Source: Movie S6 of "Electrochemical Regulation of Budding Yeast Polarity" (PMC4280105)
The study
The authors grow budding yeast (Saccharomyces cerevisiae) in microfluidic channels, apply an external electric field, and test mutants and inhibitors of membrane transport to ask whether and how electrical signals affect cell polarity.

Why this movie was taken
It compares wild-type with trk1Δ cells, which lack Trk1, a high-affinity inward potassium transporter. Haploid MAT a cells are held in 1% low-melting agarose with uniform mating pheromone (α-factor), which makes yeast grow a mating projection ("shmoo"). Two sequences are joined one after the other: first labelled "wt", then "trk1". Greyscale transmitted light, apparently phase contrast; no fluorescent marker. The arrow runs from + (anode, left) to - (cathode, right). The field strength is not given for this movie; it is 50 V/cm in similar experiments in the paper. Time is printed in minutes: 0 min on the first wt frame, 180 min on the last trk1 frame; the clock probably restarts between sequences. No scale bar.

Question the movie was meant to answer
Where on the cell does growth occur relative to the field, if anywhere in particular, and do the two genotypes behave alike?

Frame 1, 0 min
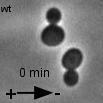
These are two wild-type MAT a budding yeast pairs, each a larger mother joined to a smaller, round bud or daughter. In yeast generally, α-factor binds the receptor Ste2 and releases Gβγ, which arrests cells in G1 and, through Far1 and Cdc24, concentrates active Cdc42 in one cortical patch. Formin-built actin cables then carry secretory vesicles there, and turgor pushes out the freshly remodelled wall as a mating projection.

Because the pheromone here is uniform, it tells cells to polarise without telling them where; they would often fall back on landmarks near the last division site. The field adds a direction: it should hyperpolarise the membrane facing the anode and depolarise the membrane facing the cathode. Trk1 brings in potassium, driven by membrane potential, so deleting it tests whether potassium transport helps a cell read that asymmetry.

At 0 min no cell shows a projection; outlines are smooth and rounded. The narrow necks show that both pairs are late in budding or have divided without separating; phase contrast cannot tell which. Any pair still in the cycle would probably finish division before arresting. Both pairs lie roughly across the field, so growth toward either electrode should be distinguishable from growth along the mother–bud axis.

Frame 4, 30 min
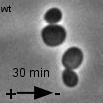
The smaller cell of each wild-type pair has begun to break symmetry, on the flank that faces the anode beside the neck. The upper one lengthens gradually from 10 min and by 30 min carries a blunt corner there; the lower one elongates obliquely, from its anode-side shoulder by the neck toward its opposite pole. Cdc42 is probably settling into one patch, so wall delivery is becoming local, but neither cell has a true projection yet.

Two cues could favour this spot: the neck side, where haploid landmarks such as Axl2 lie, and the anode-facing membrane, which the field should hyperpolarise. A landmark alone would not explain why both chose the same side of the neck, but two cells could agree by chance. The mothers swell slightly without a clear tip; the upper mother is broadening just beside the neck. That pair's neck has thinned, consistent with the cells separating after division.

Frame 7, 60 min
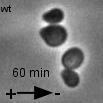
Three of the four wild-type cells are now turning polarity into local outgrowth, and all three point toward the anode. The upper daughter leads, tapering from its blunt corner into a pear shape. Its mother follows: a faint shoulder on the anode flank at 50 min becomes a pointed tip by 60 min. The lower daughter's shoulder also sharpens into a short bulge. The lower mother swells slightly but stays rounded, so it has not visibly committed to a growth site.

Tapering in place of even swelling suggests that Cdc42 is holding one patch long enough for vesicle delivery and wall loosening to build a tip. Both upper-pair tips lie well round from the neck, nearly facing the anode, which weakens a pure landmark explanation; the lower daughter's bulge, close to its neck, still fits both cues. Probably the field biases which patch wins, perhaps through hyperpolarisation, but membrane potential is not measured here.

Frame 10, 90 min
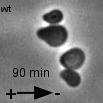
The last wild-type cell has now committed: the lower mother, still without a tip at 60 min, tapers on its anode flank by 80 min and carries a blunt point there by 90 min. Its site lies well away from the neck, so all four cells have chosen the anode side. This strengthens the case for a field cue over a neck landmark, although four cells without a no-field control remain a small sample.

The upper mother grows fastest, its point lengthening into a broad projection while the cell body barely changes. Wall insertion is therefore concentrated at the tip, probably because Cdc42 there keeps directing exocytosis. The tip looks denser than the cell body, perhaps because vesicles and organelles crowd there and the vacuole is excluded. The lower daughter lengthens more modestly.

The upper daughter, the early leader, edges forward until 70 min and then stops abruptly: between 70 and 80 min its outline shrinks by about 12%, its tip draws back slightly and a dense centre appears. It then holds that shape to 90 min. Its neighbours stay sharp and keep growing, so neither defocus nor a general osmotic change explains this well. A sudden loss of water, perhaps with loss of viability, is my guess.

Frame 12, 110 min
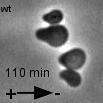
Three wild-type cells are now extending their established tips toward the anode rather than choosing new sites. The upper mother's projection lengthens, and its flanks draw in to a shallow waist, giving a true shmoo with a blunt, nearly parallel-sided tip. That shape implies a Cdc42 patch of steady width that stays put, with vesicles adding wall at the apex while the sides probably stiffen behind it.

The lower mother's point becomes a short cone with a dense apex; the paler region, probably vacuole, stays in the body. The lower daughter's bulge gains a concave flank, so it too is becoming a projection. The rear of both mothers edges slightly toward the cathode while the stalled daughter stays in place, so the tips may be pushing against the agarose, or the bodies swelling a little.

The upper daughter still does not grow and keeps its dense centre through 110 min, making a brief focus change less likely; loss of viability remains a guess.

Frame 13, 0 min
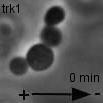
The movie now restarts with different cells, so nothing here is a response of the wild-type cells. Four trk1Δ cells form an oblique chain, all rounded or oval, smooth and without projections. Their contacts suggest recent divisions, but who budded from whom is unclear.

Losing Trk1 leaves Trk2 and weaker potassium uptake routes. In other work, reduced potassium import tends to hyperpolarise the yeast membrane, because proton pumping is less balanced by potassium entry. These cells should still sense α-factor and build a Cdc42 patch, so the test is whether they can still place it by the field. If they cannot, landmarks or chance should scatter the tips.

The smallest cell is the most informative: its contact with the large cell faces roughly cathode, so landmark and field would pull it in opposite directions. The large cell's anode flank is partly blocked by that neighbour, so its choice will be harder to interpret.

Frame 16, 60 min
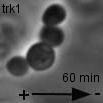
The smallest trk1Δ cell is the first mutant to depart from a round outline, with a slight bulge toward the anode. It swells while nearly round through 40 min; by 60 min its anode pole stands about 16% farther from the cell centre than the flanks beside it, opposite its contact with the large cell. A Cdc42 patch may be making wall delivery local there, but the bulge is shallow and is not yet a projection. A landmark at the contact would have pulled growth the other way, so this site leans toward the field, though a distal-pole landmark or chance could also explain one cell.

The other three cells enlarge without a clear tip, so they are still adding volume. Turgor therefore seems adequate for growth without Trk1, probably with Trk2 and weaker routes supplying potassium. Paler areas and a dark spot appear inside the large cell, perhaps as its vacuole rearranges, though focus could contribute.

By this time three of four wild-type cells had outgrowths, so the mutant seems slower to polarise. Different cell-cycle stages at the start could also cause that lag.

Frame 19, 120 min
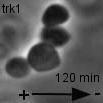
Three trk1Δ cells are now building outgrowths, and all three face the cathode, opposite to wild type. The uppermost cell gradually extends a blunt shoulder on that flank. Its neighbour elongates across the cell chain, along the field, and tapers to a point by 120 min, and the large cell, still round at 80 min, has a broad corner there by 100 min that then advances. The smallest cell keeps enlarging, but its anode bulge blurs into an oval lying along the field, without a distinct tip. Any patch there was probably weak or spread out.

The mutants can therefore still polarise and grow locally; what seems changed is which side wins. Contact with the smallest cell could block the large cell's anode side, but the upper two have free anode flanks, so obstruction cannot explain all three. Probably Trk1-dependent potassium entry or membrane potential favours the anode side, and without it another field-sensitive process dominates. A cathode-directed process is plausible: in a companion movie of the same study, rsr1Δ cells bud toward the cathode. Three cells could still agree by chance. Polarisation also remains later than in wild type, where all four had committed by 90 min.

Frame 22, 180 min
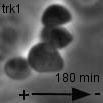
The three committed trk1Δ cells keep growing at the sites they already chose, so their cathode-facing polarity is stable rather than a passing fluctuation. The large cell's corner advances into a broad, blunt lobe as its flank draws slightly inward; the tapered middle cell advances about as far, and the uppermost cell's shoulder narrows into a blunt point. The middle cell's rear pales from 140 min while its growing side stays dense, perhaps because the vacuole enlarges behind and cytoplasm gathers in front, though overlap or focus could contribute. The smallest cell keeps enlarging as a broad oval along the field, its edge softening as it leaves focus, and still shows no distinct growth tip.

Without Trk1, the mutants retain pheromone-induced outgrowth but not wild type's anode preference. Phosphatidylserine, a negatively charged lipid, is needed to localise yeast Cdc42 in other work (PMC8440936); the membrane potential might act through it, but nothing here reports lipids. Relative to its body, the middle cell's outgrowth is now as long as the leading wild-type projection at 110 min, so local growth can be strong without Trk1. The other two remain shorter and blunter, perhaps reflecting later commitment or less focused wall delivery. Three cells cannot separate a true reversal from lost orientation.

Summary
Uniform α-factor tells MAT a cells to build a mating projection without saying where. The field supplies direction by probably hyperpolarising the anode-facing membrane. A Cdc42 patch then guides secretion, and turgor extends the remodelled wall; none of these molecules is imaged here.

All wild-type cells were rounded at 0 min. The smaller cells broke symmetry by 30 min, three of four had outgrowths by 60 min and all four by 90 min. Three kept extending the same tips through 110 min, so their polarity sites were stable; the fourth, an early leader, stopped and shrank abruptly between 70 and 80 min.

The trk1Δ cells enlarged for longer before polarising. One bulged slightly toward the anode by 60 min but then broadened into an oval without a tip. The other three formed outgrowths between about 80 and 120 min and held these sites to 180 min. Trk1 is therefore not essential for growth or polarisation, but probably helps couple membrane potential to the choice of site. Phosphatidylserine, which yeast Cdc42 needs for correct localisation (PMC8440936), is one possible link that this movie does not test.

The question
The two genotypes do not behave alike. Wild-type growth occurred on the anode-facing side in all four cells, developing at 60 min and clearest at 110 min. Three trk1Δ cells instead grew on the cathode-facing side, seen at 120 and 180 min; the fourth bulged weakly toward the anode at 60 min but had no distinct outgrowth at 180 min.

The movie answers the question partly. It shows where these cells grew and that the mutants did not keep the wild-type anode preference. For wild type, a companion movie adds a control: after the field was reversed, a shmooing cell grew a second projection toward the new anode. No such test is shown for trk1Δ, and with four cells per genotype and touching neighbours the movie cannot distinguish true reversal from random orientation.

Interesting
The smallest trk1Δ cell's anode bulge at 60 min never became a projection; by 120 min the cell was an oval lying along the field. Its polarity patch may have been weak or have dispersed, although rolling, defocus or uneven swelling could look similar. My confidence is low; imaging Cdc42 activity and Bem1 in many cells would test it.

The trk1Δ outgrowths differ among themselves at 180 min. Relative to its body, the middle cell's tapered outgrowth is as long as the leading wild-type projection at 110 min, while its two neighbours' are shorter and blunter. Losing Trk1 therefore need not weaken local growth, only redirect or delay it. Confidence is moderate, since contacts hide parts of the cell bodies and no scale bar links the sequences. Matching cells by cell-cycle stage, measuring Cdc42 width and turgor, and restoring TRK1 or varying external potassium would separate direction from growth.

The upper wild-type daughter grew until 70 min, then within ten minutes lost about 12% of its outline area, gained a dense centre and stopped through 110 min while its neighbours kept growing. The abrupt change is clear; sudden water loss or death is only a likely cause. A viability dye with and without pheromone and field would show whether either contributes.

